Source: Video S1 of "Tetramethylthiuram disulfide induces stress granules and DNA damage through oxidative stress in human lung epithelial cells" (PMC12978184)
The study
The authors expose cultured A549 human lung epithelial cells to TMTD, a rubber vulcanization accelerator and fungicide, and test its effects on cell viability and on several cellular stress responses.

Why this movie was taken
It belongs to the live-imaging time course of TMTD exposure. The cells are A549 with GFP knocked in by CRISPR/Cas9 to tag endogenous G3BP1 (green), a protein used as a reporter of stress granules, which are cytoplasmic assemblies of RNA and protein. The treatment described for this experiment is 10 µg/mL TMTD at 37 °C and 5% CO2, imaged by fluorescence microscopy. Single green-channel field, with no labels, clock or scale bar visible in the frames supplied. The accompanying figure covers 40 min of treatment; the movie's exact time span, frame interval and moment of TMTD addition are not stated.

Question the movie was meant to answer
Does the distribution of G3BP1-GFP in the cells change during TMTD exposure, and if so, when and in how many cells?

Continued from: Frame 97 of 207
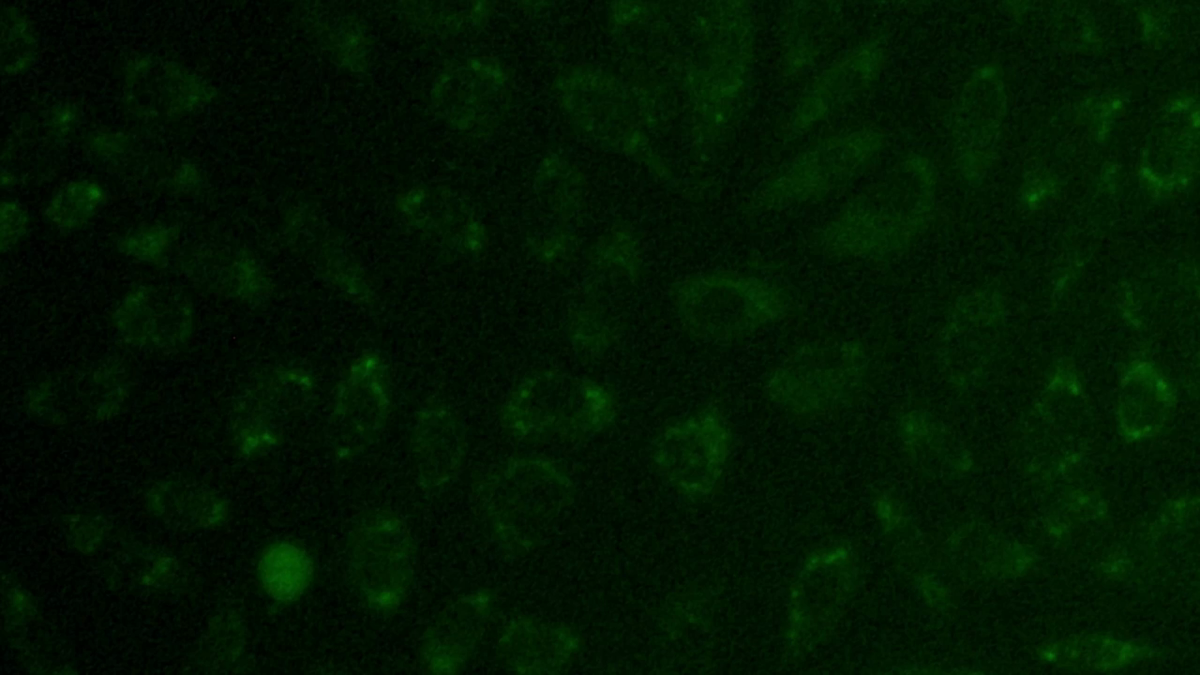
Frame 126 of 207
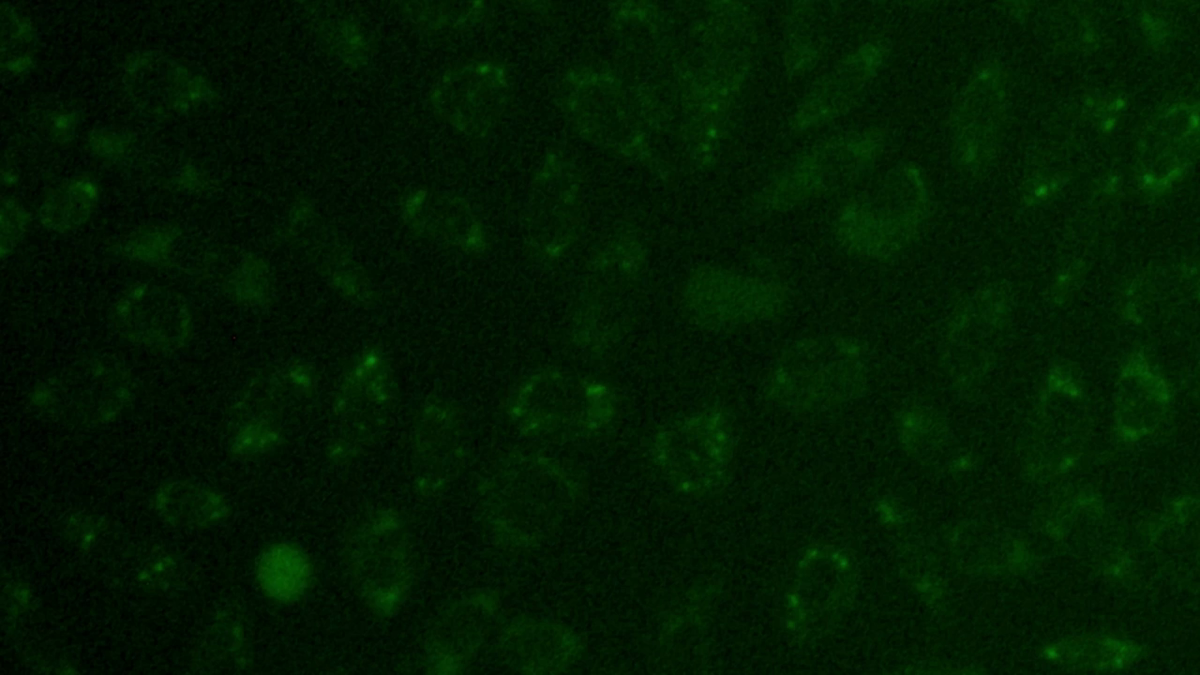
G3BP1 condensation is becoming more punctate and reaching more of these A549 cells, as expected if stress granules are still maturing. In the narrow cell above centre, one or two foci become a short row. In the elongated cell at lower right, a nearly continuous perinuclear band resolves into separate foci, and the broad cell right of centre gains its first foci at its edges. Recruitment of G3BP1 and released mRNA into denser assemblies would produce this. Most of the field's new foci come at the first of three steps, after which the number levels off, so later change is mainly sharpening.

The smooth spindle-shaped cell at centre behaves differently. Its dark nucleus fills over the three steps until the signal is nearly even, and its pointed end blunts, without distinct foci. G3BP1 has probably entered the nuclear space because the envelope broke down at mitotic entry or lost its barrier during injury. Cytoplasm thickening over the nucleus could look similar. Its neighbours keep their nuclei dark, so focus alone is less likely.

A second smooth cell, above and to its right, draws in its long body into a rounder crescent around a nucleus that stays dark. Contraction therefore does not by itself let G3BP1 into the nucleus, nor does it require granules.

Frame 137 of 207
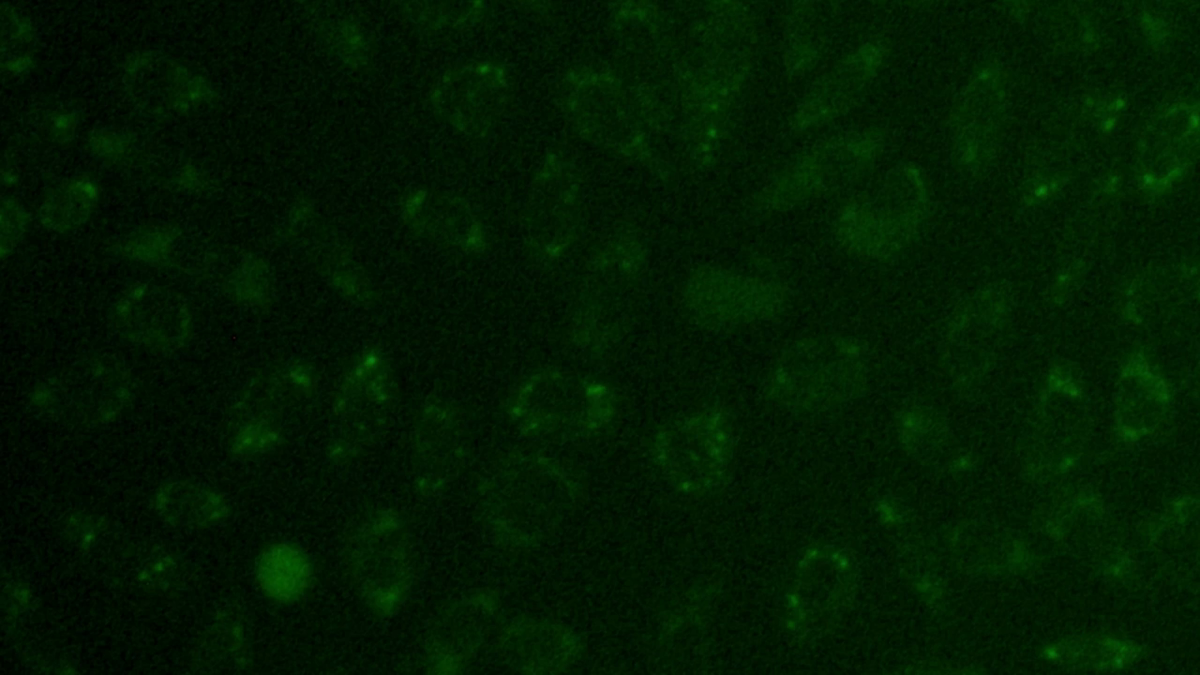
G3BP1 does not visibly redistribute in these A549 cells over this interval. The foci beaded around the central nuclei, the short row in the narrow cell above them and the separate foci in the lower-right cell all keep their positions, shapes and brightness. Even the fine cytoplasmic texture matches, so this is probably another held time point. It cannot show that granule assembly has levelled off, and because the movie advances in steps, frame counts do not give a rate of condensation.

The mixed response also stands as it was: many cells carry candidate stress granules, while the rounded cell and the central cell with the filled-in nucleus keep diffuse G3BP1. That central cell neither rounds up further nor shows a chromosome-shaped dark zone, but a held image could not reveal either, so mitotic entry and loss of the nuclear barrier through injury both remain open.

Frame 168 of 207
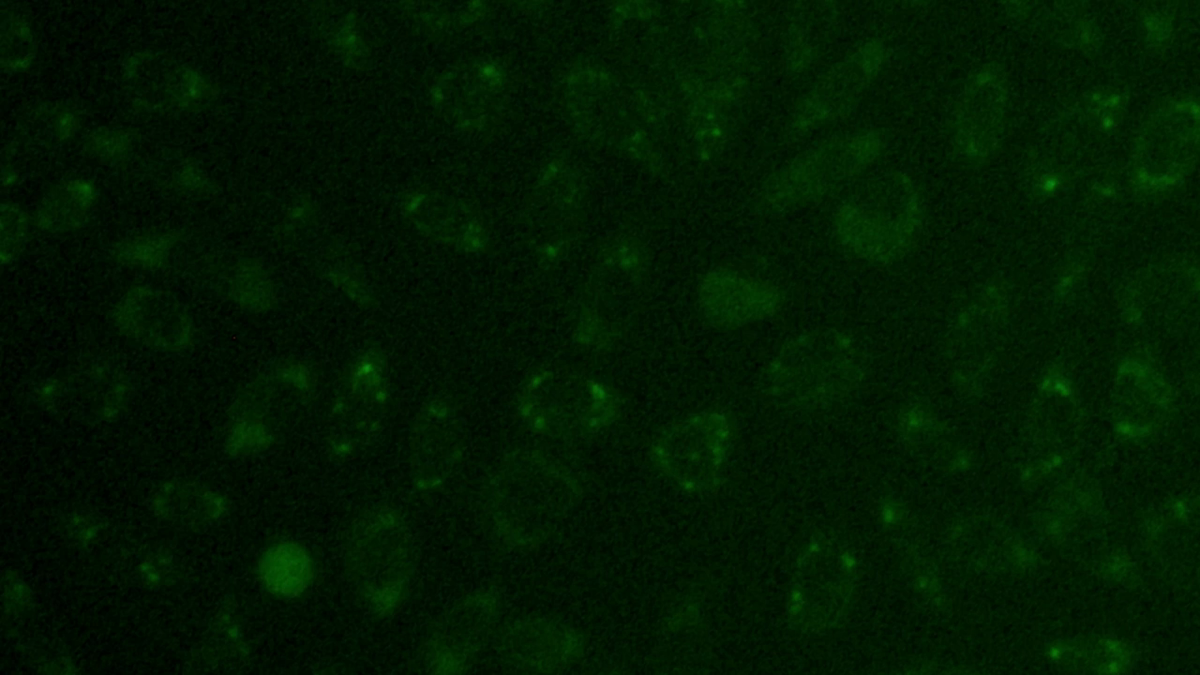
G3BP1 assemblies are now remodelling rather than simply multiplying in these A549 cells, and the field as a whole gains no more foci. In the crowded group far from the sparse margin, an elongated patch tightens into one compact focus, and the ringed cell above centre now has its brightest G3BP1 at one nuclear pole. Fusion or exchange of G3BP1 and mRNA between neighbouring granules could produce fewer, larger assemblies, though no merger is resolved. The broad cell right of centre keeps its edge foci.

Other cells move the opposite way. The neighbour of the elongated cell left of centre loses its sharp foci and is left with smooth patches, and a round cell further toward the sparse margin softens to a smooth ring, while the elongated cell beside the first keeps bright foci. Granules may be dissolving in some cells as they persist in others, or cells of different height may be leaving focus.

The central cell with the filled nucleus contracts stepwise into a compact wedge, about a quarter shorter, still without foci. Contraction fits either mitotic rounding or injury. The lack of a chromosome-shaped dark zone does not decide it, because chromosomes seen face-on or out of focus would leave none. The rounded cell also stays diffuse.

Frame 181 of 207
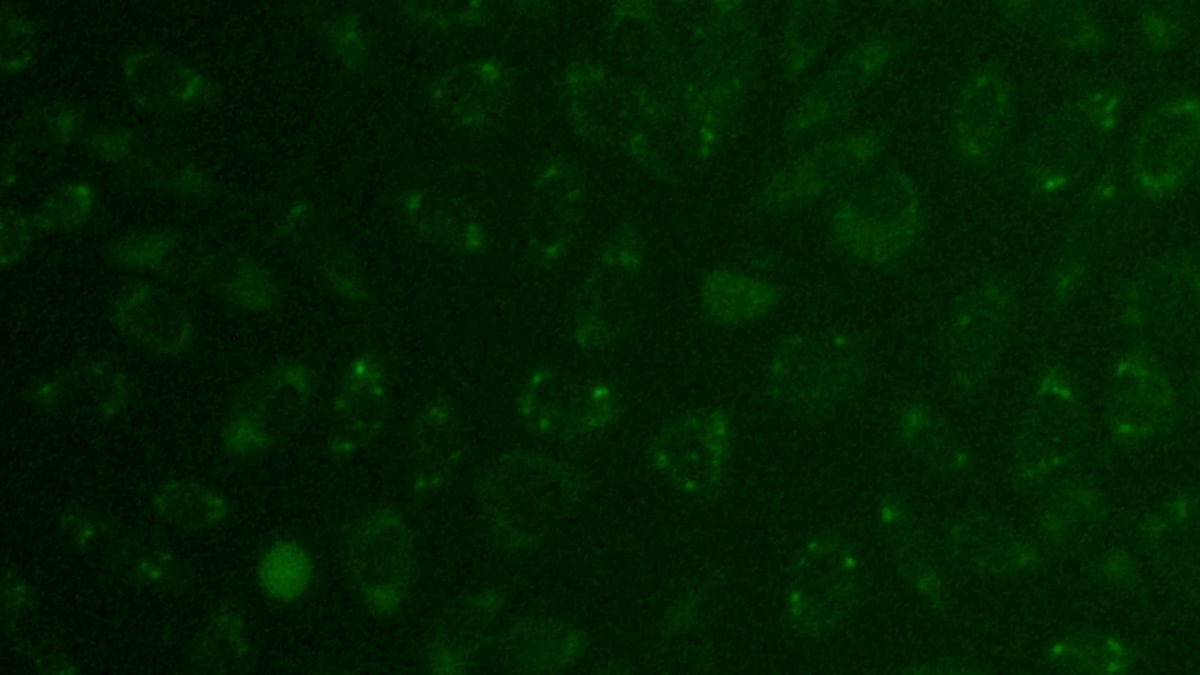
G3BP1 assemblies keep consolidating in some of the A549 cells that already had them, giving fewer blurred patches and more compact foci. In the left cell of the central pair, a streak along the nuclear edge tightens into one bright focus. The narrow cell to its left keeps close paired foci at both nuclear poles, and the elongated cell beyond it concentrates its polar patch into a single bright spot. Stress granules in other cells coarsen by fusing and recruiting G3BP1 and mRNA; that is probably happening here, though no merger is resolved.

The broad cell right of centre keeps its edge foci, and the one at its upper edge becomes more compact, so this late responder is following the same course. Not every cell advances: a bright focus in the crowded group weakens and flattens, and the large faint cell below the pair only blurs, so movement through focus contributes.

The cell with the filled nucleus contracts a little further but still tapers to a short point, without foci. The rounded cell also stays diffuse and shows no division, so neither fate is settled.

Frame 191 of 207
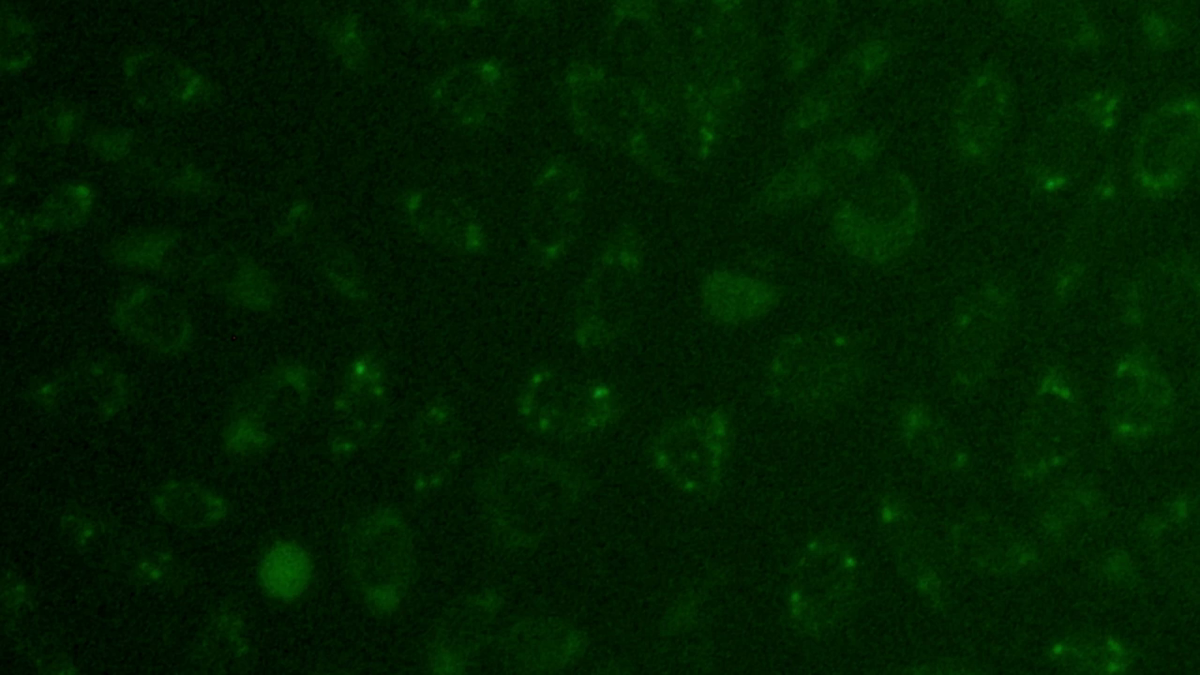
G3BP1 does not visibly redistribute in these A549 cells over this interval. Foci around the central pair's nuclei, in the narrow cell to their left and at the edge of the broad cell right of centre keep the same places and brightness. Even fine cytoplasmic texture matches, so this is another held time point, and it cannot show whether candidate stress granules have stabilised.

The view does clarify the mixed response. The crescent-shaped cell above and to the right of the filled-nucleus cell holds G3BP1 in smooth cytoplasm around a clearly dark nucleus, without distinct foci. Its nuclear barrier to G3BP1 appears intact, so mitotic envelope breakdown or injury need not explain every non-responder; weaker stress or less free mRNA could, though neither is measured.

The filled-nucleus cell keeps its short tapered end and even signal. Its fate and that of the rounded cell remain open.

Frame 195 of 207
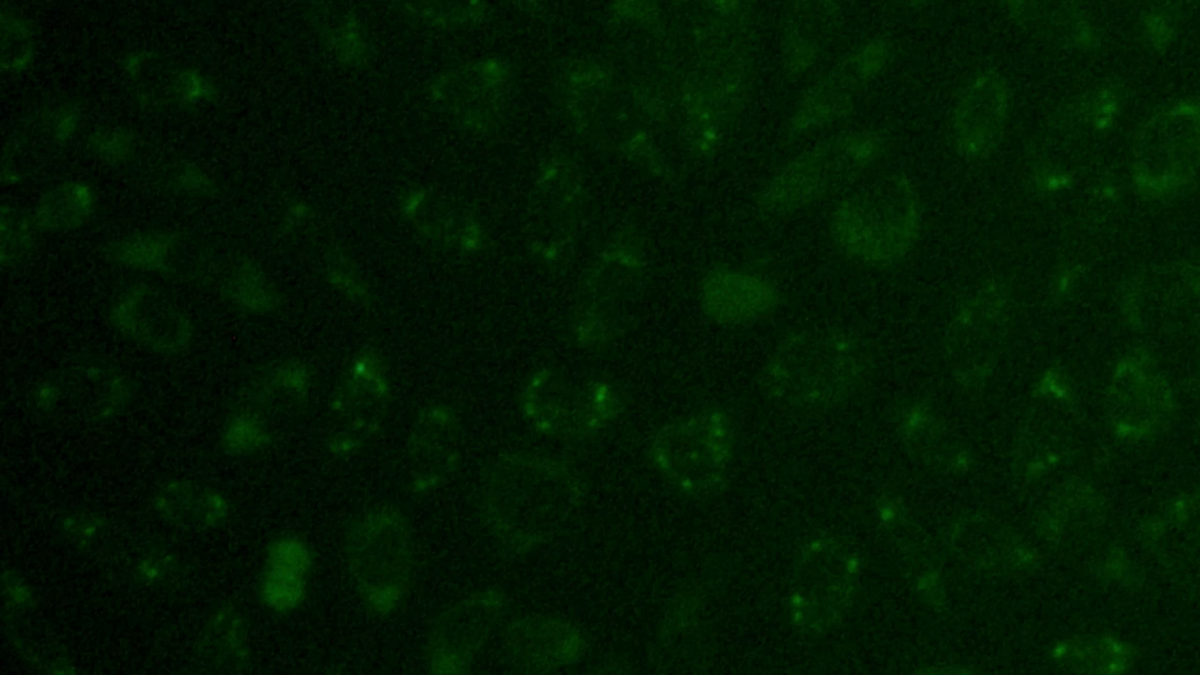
The rounded A549 cell is now dividing: it has elongated by about a third and pinched at the middle into two similar lobes, each filled with diffuse G3BP1. Its waist is about a fifth narrower than the lobes. A cleavage furrow of this kind is normally cut by a contractile actomyosin ring after the chromosomes separate, so this cell passed anaphase unseen between two time points. Two faint darker bands lie on either side of the waist and may be the separated chromosome sets, though their contrast is weak. The dark midline band seen at the start was therefore very probably its metaphase plate. The cell keeps G3BP1 smooth while neighbours hold candidate stress granules, which fits reports that mitotic cells resist granule assembly, and its cytokinesis machinery still works well enough to furrow.

Condensation elsewhere changes little. The oval cell above and to the left of the divider, which already had foci at both poles, shows them more sharply against a dimmer ring. The central pair keeps its foci with small rearrangements.

The crescent cell keeps a dark nucleus and the filled-nucleus cell an even signal; both stay undivided and without clear foci.

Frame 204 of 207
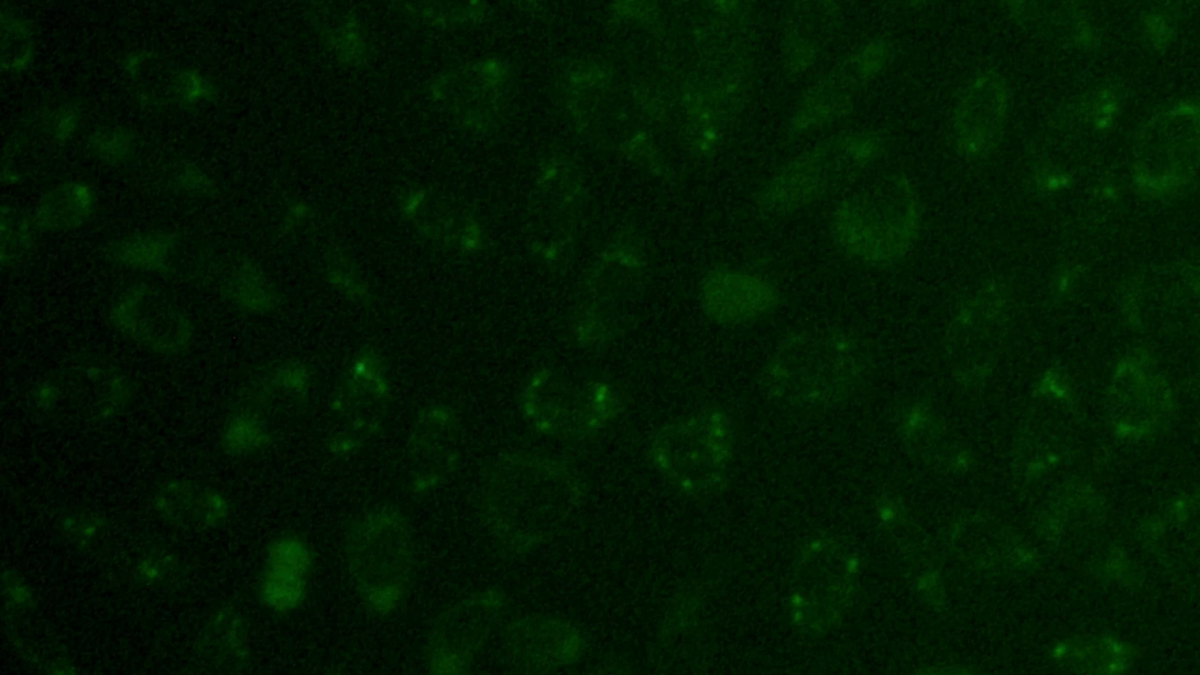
G3BP1 does not visibly redistribute over this interval. Every focus in the central pair and the lower-right cell keeps its place and brightness, and the divider's furrow is no deeper. Because a live contractile ring would be expected to keep closing, this is probably one time point held to the end. It shows neither a plateau in condensation nor stalled cytokinesis.

The state reached is still informative. Many A549 cells that began with smooth cytoplasmic G3BP1 now carry several foci around the nucleus, probably stress granules. The right cell of the central pair also has a faint focus inside its ring, most likely in thin cytoplasm above or below the nucleus. The large faint cell below the pair, the crescent cell, the filled-nucleus cell and the divider lack clear foci, so the response is widespread but incomplete. Without an untreated control, an RNA marker or a translation readout here, neither TMTD as the cause nor the granules' identity is proven.

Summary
G3BP1 is an RNA-binding protein that is normally dispersed in the cytoplasm. In other stressed cells, stalled translation initiation releases mRNA from polysomes, and G3BP1 crosslinks that RNA into stress granules. The movie holds only 15 distinct time points, each kept on screen for 12 to 16 frames. In these A549 cells, G3BP1 stayed smooth and largely outside nuclei for the first three (frames 1 to 43). The first plausible foci appeared in a few cells at frame 44 and were clearer at 57. From frame 72 to 99 foci multiplied and beaded the cytoplasm around many nuclei while the diffuse signal between them dimmed, as recruitment would produce. Their number then levelled off. From frame 126 they mainly rearranged and compacted, and by the end somewhat fewer were visible, with some cells losing theirs. Several cells also drew in their processes and shortened. Meanwhile one rounded cell, very probably in metaphase at frame 1, had furrowed by frame 195 with its G3BP1 still diffuse. Another cell's nuclear region filled with G3BP1 as the cell contracted.

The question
Yes, G3BP1-GFP redistributes: it goes from smooth cytoplasm (frames 1 and 30) to discrete foci, first plausible at frame 44, clear by 72 to 85 and still present at 204. Among 39 cells that could be judged, those with at least two detectable foci rose from 2 at frames 1 and 30 to 7 at frame 44, 18 at frame 72, 24 at frame 99 and 26 at the end, about two-thirds. The count depends on the detection threshold and on focus, but noise added to the early images did not produce such a rise. The onset relative to TMTD addition stays unknown, because addition and interval are not shown. If the movie spans the 40 min of the accompanying figure, time points would be roughly 3 min apart, but that is a guess. The foci behave like stress granules; their identity and TMTD's causal role need RNA markers and untreated controls.

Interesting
1. The dividing cell keeps G3BP1 diffuse while its neighbours form foci (frames 85 to 204). Mitotic cells may resist assembly, perhaps because ribosomes hold on to their mRNA, or because a kinase such as DYRK3, which promotes disassembly of stress granules and of nuclear speckles at mitotic entry (PMC8097338), keeps condensates dissolved. Division is near certain from the furrow; resistance is only suggested by one cell. Imaging many DNA-labelled mitotic cells with and without TMTD would test it.

2. The central smooth cell loses its dark nucleus between frames 99 and 126 and shortens by about 40% between frames 44 and 195, without clear foci. This could be mitotic entry with envelope breakdown, or injury that opens the nuclear barrier. Contraction alone is not the cause: the crescent cell shortens by about a third with a dark nucleus and no clear foci, and the flat spindle cell near the lower edge shortens by nearly 40% while carrying bright foci. I am confident of the changes, not the cause. DNA, lamin and viability dyes, with longer imaging, would separate these.

3. The neighbour of the elongated cell left of centre has sharp foci at frame 85 but mostly smooth patches at 168 and 204, while the elongated cell beside it keeps its foci. Some cells may dissolve granules and recover during exposure. Confidence is low, since cells at different heights can leave focus separately. Z-stacks tracking single cells alongside phospho-eIF2α and a translation reporter would test it.

